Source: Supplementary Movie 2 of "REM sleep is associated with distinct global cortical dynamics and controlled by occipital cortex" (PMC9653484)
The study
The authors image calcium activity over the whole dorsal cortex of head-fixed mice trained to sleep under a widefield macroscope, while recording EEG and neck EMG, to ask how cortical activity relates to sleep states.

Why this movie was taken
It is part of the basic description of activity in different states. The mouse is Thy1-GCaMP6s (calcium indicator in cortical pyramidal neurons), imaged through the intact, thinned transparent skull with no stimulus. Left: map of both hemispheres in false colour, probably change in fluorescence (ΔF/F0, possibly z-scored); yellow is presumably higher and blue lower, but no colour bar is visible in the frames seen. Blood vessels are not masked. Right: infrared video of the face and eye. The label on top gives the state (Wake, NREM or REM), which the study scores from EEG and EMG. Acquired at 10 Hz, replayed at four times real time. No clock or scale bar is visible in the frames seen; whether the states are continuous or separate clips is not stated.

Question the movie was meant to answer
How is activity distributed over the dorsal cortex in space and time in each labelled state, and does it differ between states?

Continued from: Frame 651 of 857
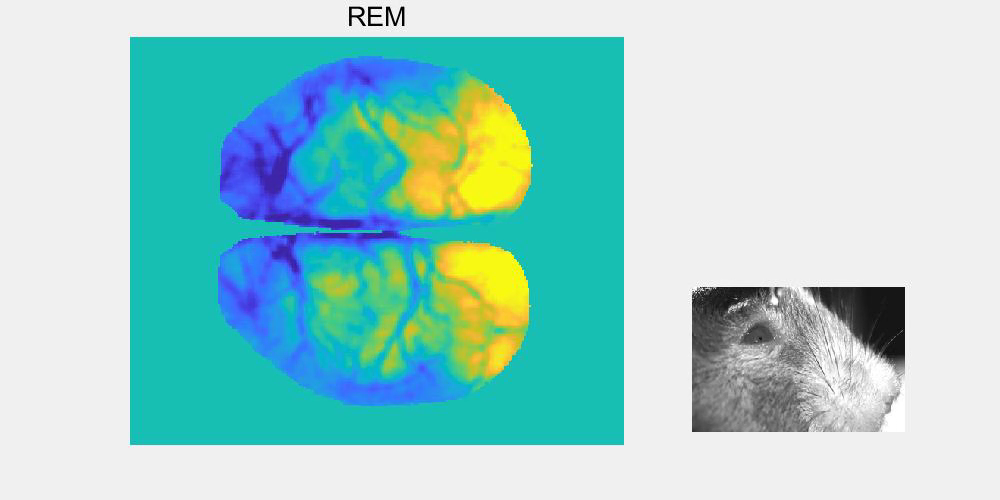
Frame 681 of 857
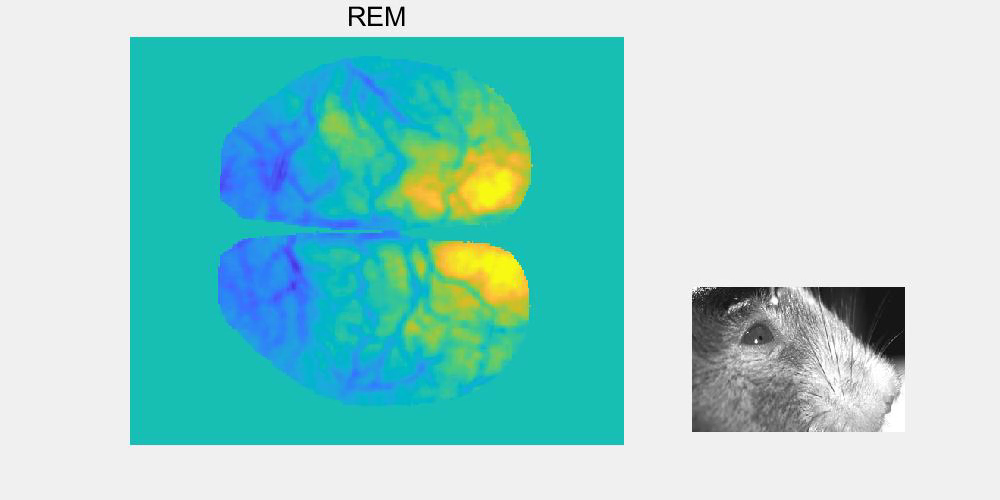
The REM cortex withdraws from the visual and central areas it had recruited, then surges again and eases. The lagging hemisphere's visual cortex fades first, and central activity falls on the dominant side. A compact, probably somatosensory patch then rises and fades in the lagging hemisphere alone. Because the central areas take turns, a simple outward spread is less convincing; local excitability or uneven thalamic input may matter more.

The eyelid, snout and whiskers then jerk together, the largest facial movement of this REM segment so far, and the corneal reflection brightens. Within about 0.6 s the anterior retrosplenial focus on the lagging side climbs from about half to over three-quarters of the display range, with a smaller rise opposite and a return of visual activity. This repeats the order of the earlier eyelid event and surge, as a phasic REM discharge driving face and cortex together might produce, though a brief arousal is possible; the label stays REM. The posterior cores stay at the display ceiling until late, so their own rebound cannot be judged. Frontal cortex and veins darken with the surge and lighten as it subsides, so blood volume or mean subtraction probably still shapes this seesaw.

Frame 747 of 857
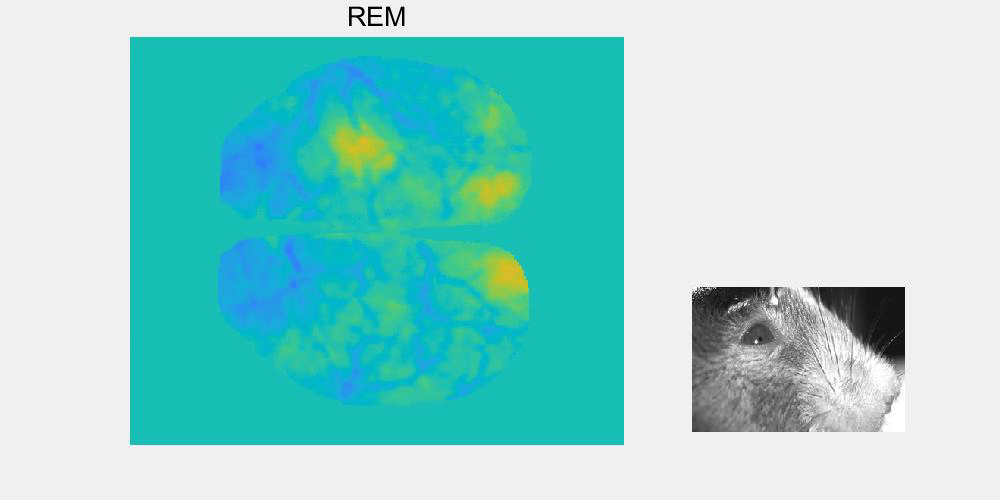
The REM cortex re-expands its retrosplenial event twice, then largely lets it go. The cores rebound in both hemispheres with spread into visual cortex, ease, and spread again almost symmetrically while central and lateral cortex falls. An eyelid and whisker movement comes about 0.4 s before the first peak and a smaller eye movement about 0.8 s before the second, as before the earlier surges. Phasic brainstem drive reaching both face and posterior cortex could explain this, but twitch feedback cannot be excluded; the surges do not establish a rhythm.

Activity next contracts onto paired strips along the midline, within retrosplenial cortex and the medial areas in front of it, with a smaller flare about 3 s after the first peak. The two sides then uncouple: the formerly lagging hemisphere fades first while the other keeps its core and lateral visual cortex, until only small paired cores remain. A strong patch, probably somatosensory, now rises in the lagging hemisphere alone, close to its earlier one-sided patch. The face is still at that moment, suggesting a locally excitable site or one-sided central input.

Frontal cortex and sinus lighten as the event subsides, consistent with easing blood volume or mean subtraction.

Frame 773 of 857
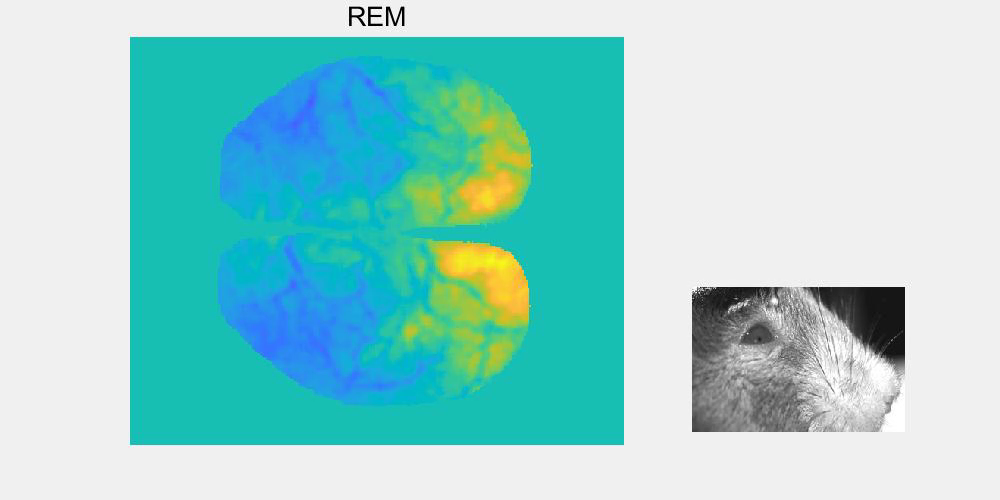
The REM cortex ignites its medial event again, so what I called largely letting it go was only a lull. The one-sided, probably somatosensory patch fades first. Within a few frames both medial cores then surge together, fitting a renewed burst of shared thalamic or callosal drive onto recurrently excited, probably retrosplenial cortex.

As the cores ease, activity spreads to lateral parts of the broader pole on both sides, more strongly in the lagging hemisphere, perhaps through retrosplenial connections to visual areas. A small medial patch near the dominant side's tapered pole rises and fades, so that end is not uniformly silent. Both cores now rebound, the dominant one most strongly, while central cortex stays low. Repeated returns to the same sites suggest a favoured network, but the intervals do not establish a rhythm.

The whiskers stay quiet, but the corneal reflection disappears with this last rebound, perhaps a REM eye movement. The tapered pole darkens again too, so blood volume or mean removal may still deepen the contrast.

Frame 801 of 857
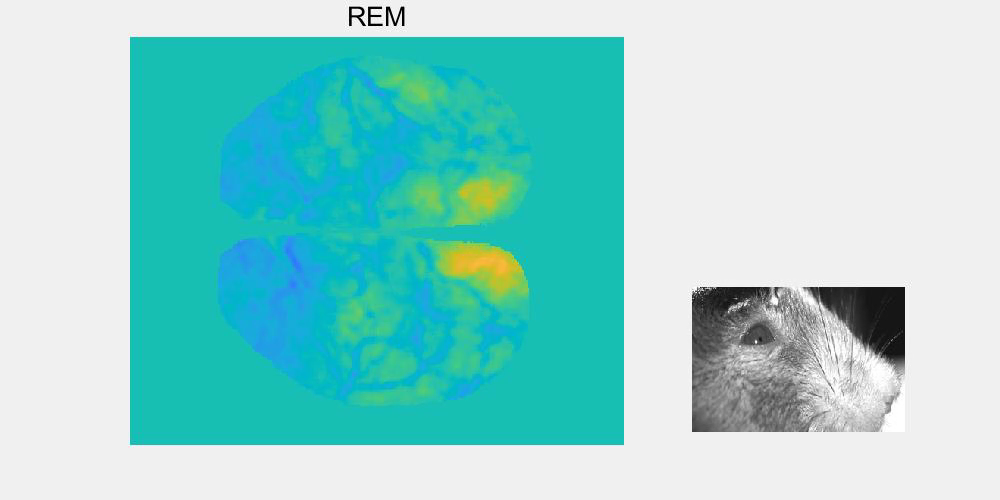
The REM cortex carries the retrosplenial event to a bilateral peak and then winds it down. Both cores strengthen together, along with the lagging side's second medial focus and visual cortex, again fitting shared thalamic or callosal drive. The whiskers and eyelid move in the half second before this peak, repeating the order seen before earlier surges; a phasic REM discharge or brief movement feedback could both contribute, but the rise was already under way. Central, probably somatosensory, cortex lifts on both sides, more broadly on the dominant side, though vessels break it into patches.

The lateral and second foci then fade fastest, leaving paired medial cores that shrink without disappearing. The decline takes longer than the rise, perhaps because drive wanes gradually, but slow GCaMP6s decay would also stretch it. Central cortex stays modestly raised, and a weak lateral patch emerges late in the lagging hemisphere, so activity is redistributing as the main event subsides.

Frontal cortex is darkest near the peak and lightens with the decline; this close timing fits mean subtraction at least as well as a delayed blood-volume response.

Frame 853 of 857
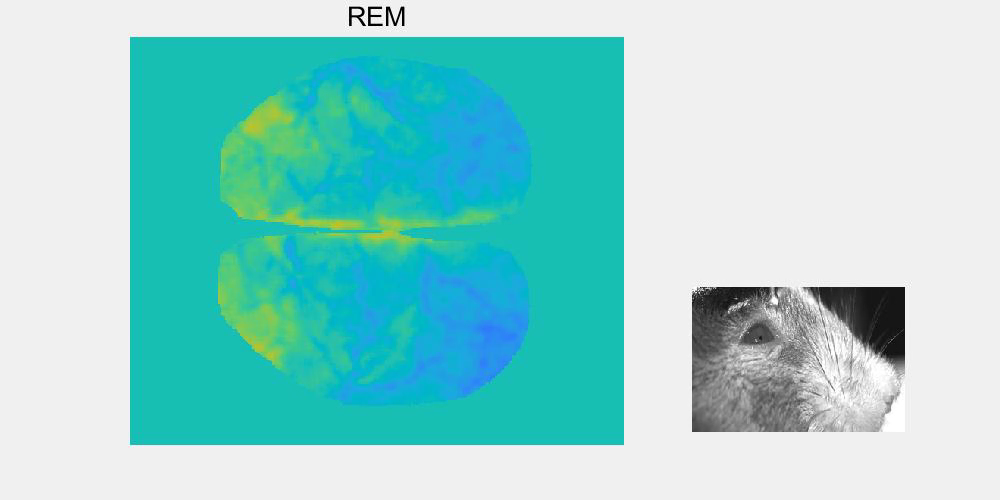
The REM cortex hands activity from its medial, probably retrosplenial, cores to the tapered, probably frontal, pole. Both cores first rebound briefly, so the wind-down I described was incomplete; they then fade, the lagging side's faster, as both tapered areas rise to strong paired patches. These patches shift to the lateral edge while the medial cores partly return, mainly on the dominant side, and lateral central cortex falls. Finally the broader pole becomes the lowest cortex on both sides.

Shared callosal or thalamic drive probably pairs each network, with recruitment switching between them. The temporary overlap of the two ends revives the first REM pattern and shows they are not strict opposites. The compact, shifting tapered foci suggest real activity there, which mean removal or easing blood volume alone would not readily explain.

The sinus margin brightens abruptly at the end, again fitting a vascular change or slight movement. The corneal reflection dims beforehand, perhaps an eye movement, but quiet whiskers and the REM label give no clear sign of waking.

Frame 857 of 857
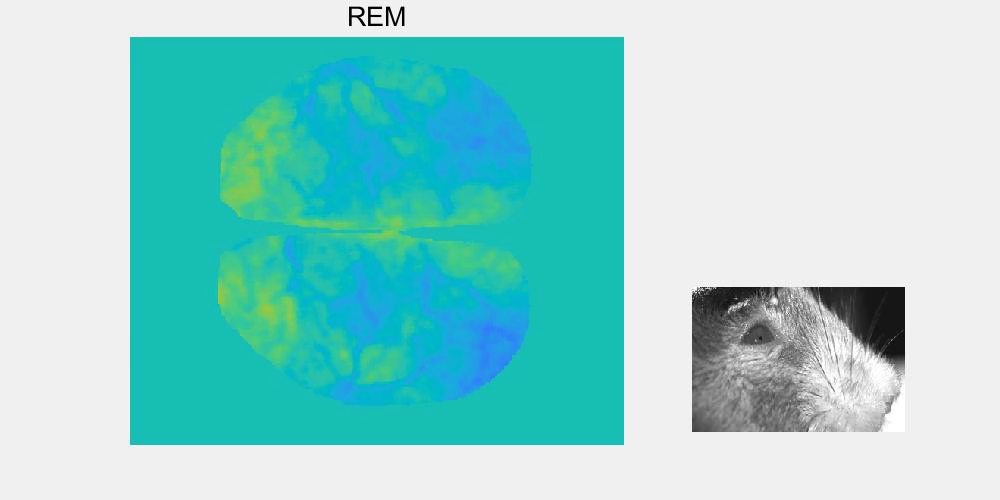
The REM cortex begins to re-engage its medial, probably retrosplenial, areas before the tapered, probably frontal, pole has gone quiet. Strips beside the midline rise steadily in both hemispheres, wider in one, while lateral parts of the broader pole, probably visual cortex, stay lowest. The tapered patches weaken at their lateral edges and spread medially, and small lateral central patches rise on both sides. Shared thalamic or callosal drive could pair the returning medial areas, and the overlap again argues against a strict switch between the two ends. The sinus margin fades as neighbouring medial cortex rises, so its brightening was brief and probably vascular or movement-related. The face stays still.

The movie ends mid-change. Its REM segment favours sustained, recurring medial events, whereas the NREM segment changed regional pattern faster and waking included longer somatosensory-type bouts, but one segment per state cannot show that these differences are general.

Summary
Cortical pyramidal neurons, coupled by callosal, corticocortical and thalamic connections, kept active without a stimulus; GCaMP6s reports their pooled, slowed calcium activity. Times assume one movie frame per 10 Hz acquisition. The narrow end of the map is frontal, the broad end posterior.

In wake (0 to 30 s), regional patterns alternated. Paired, probably somatosensory patches dominated around 13–20 s, starting some 2.5 s before vigorous snout movement. In NREM (30 to 55.5 s), frontal, somatosensory, far-lateral, visual and retrosplenial sites took turns, each for about a second or less. In REM (55.6 to 86 s), medial frontal and retrosplenial cortex were active first. A retrosplenial event then began in one hemisphere at about 62 s, reached both, and surged into visual and briefly central cortex at 64–65 s. It recurred until about 80 s, before frontal activity returned. Neuromodulatory tone probably shapes these differences, but was not measured. Both label changes are splices, so no natural transition is shown.

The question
Partly. Relative activity was regional and often bilateral in every state. The map average hardly changes throughout, so it was probably subtracted; a companion recording without this shows large whole-cortex swings, so uniform activation cannot be excluded here. Pattern persistence differed clearly: maps 0.8 s apart, after removing each segment's average map, correlated 0.71 in REM, 0.46 in wake and only 0.13 in NREM. Wake included sustained central patches (frames 133–200). NREM moved quickly among paired and one-sided sites (303–553). REM showed the strongest and longest events, in retrosplenial and visual cortex with low frontal cortex (625–801; strongest at 647). The sites are not exclusive: retrosplenial foci also flashed in NREM (439, 507, 553), and REM also engaged frontal cortex (601, 827–857). One segment per state, mean subtraction, unmasked vessels and a display ceiling reached by the retrosplenial cores (about 639–679) prevent general or quantitative conclusions.

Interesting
First, one hemisphere's retrosplenial core led the REM event by about 0.5 s (frames 617–635), with its visual cortex leading by longer, and other patches rose on one side only (659, 747). Hemispheres may be recruited separately and then coupled through the callosum. I am confident of the asymmetry but not the cause; silencing callosal axons or recording both thalami would test it.

Second, the sinus and its branches were bright in wake, near neutral in NREM and darkest during the REM surges. Blood volume rises in sleep, most in REM (PMC7758068), and could distort the calcium map. In a companion recording the sinus also changed under 405-nm control light, though much less than under 470 nm, so a vascular or movement contribution is likely but its size here is unknown. Simultaneous reflectance imaging, or GFP control mice, would measure it.

Third, five of six REM surge peaks (647, 673, 695, 711, 783, but not 759) came 0.4–0.8 s after an abrupt eyelid, eye or whisker movement; two eye shifts (733, 831) had no surge. Phasic brainstem activity might drive both face and retrosplenial cortex, and in rats hippocampal-retrosplenial interaction peaks in phasic REM (PMC8219679). I am fairly confident of the timing in this segment but not the cause, since brief arousal, twitch feedback or movement effects could contribute; eye tracking with EEG and brainstem recording over many events would test it.

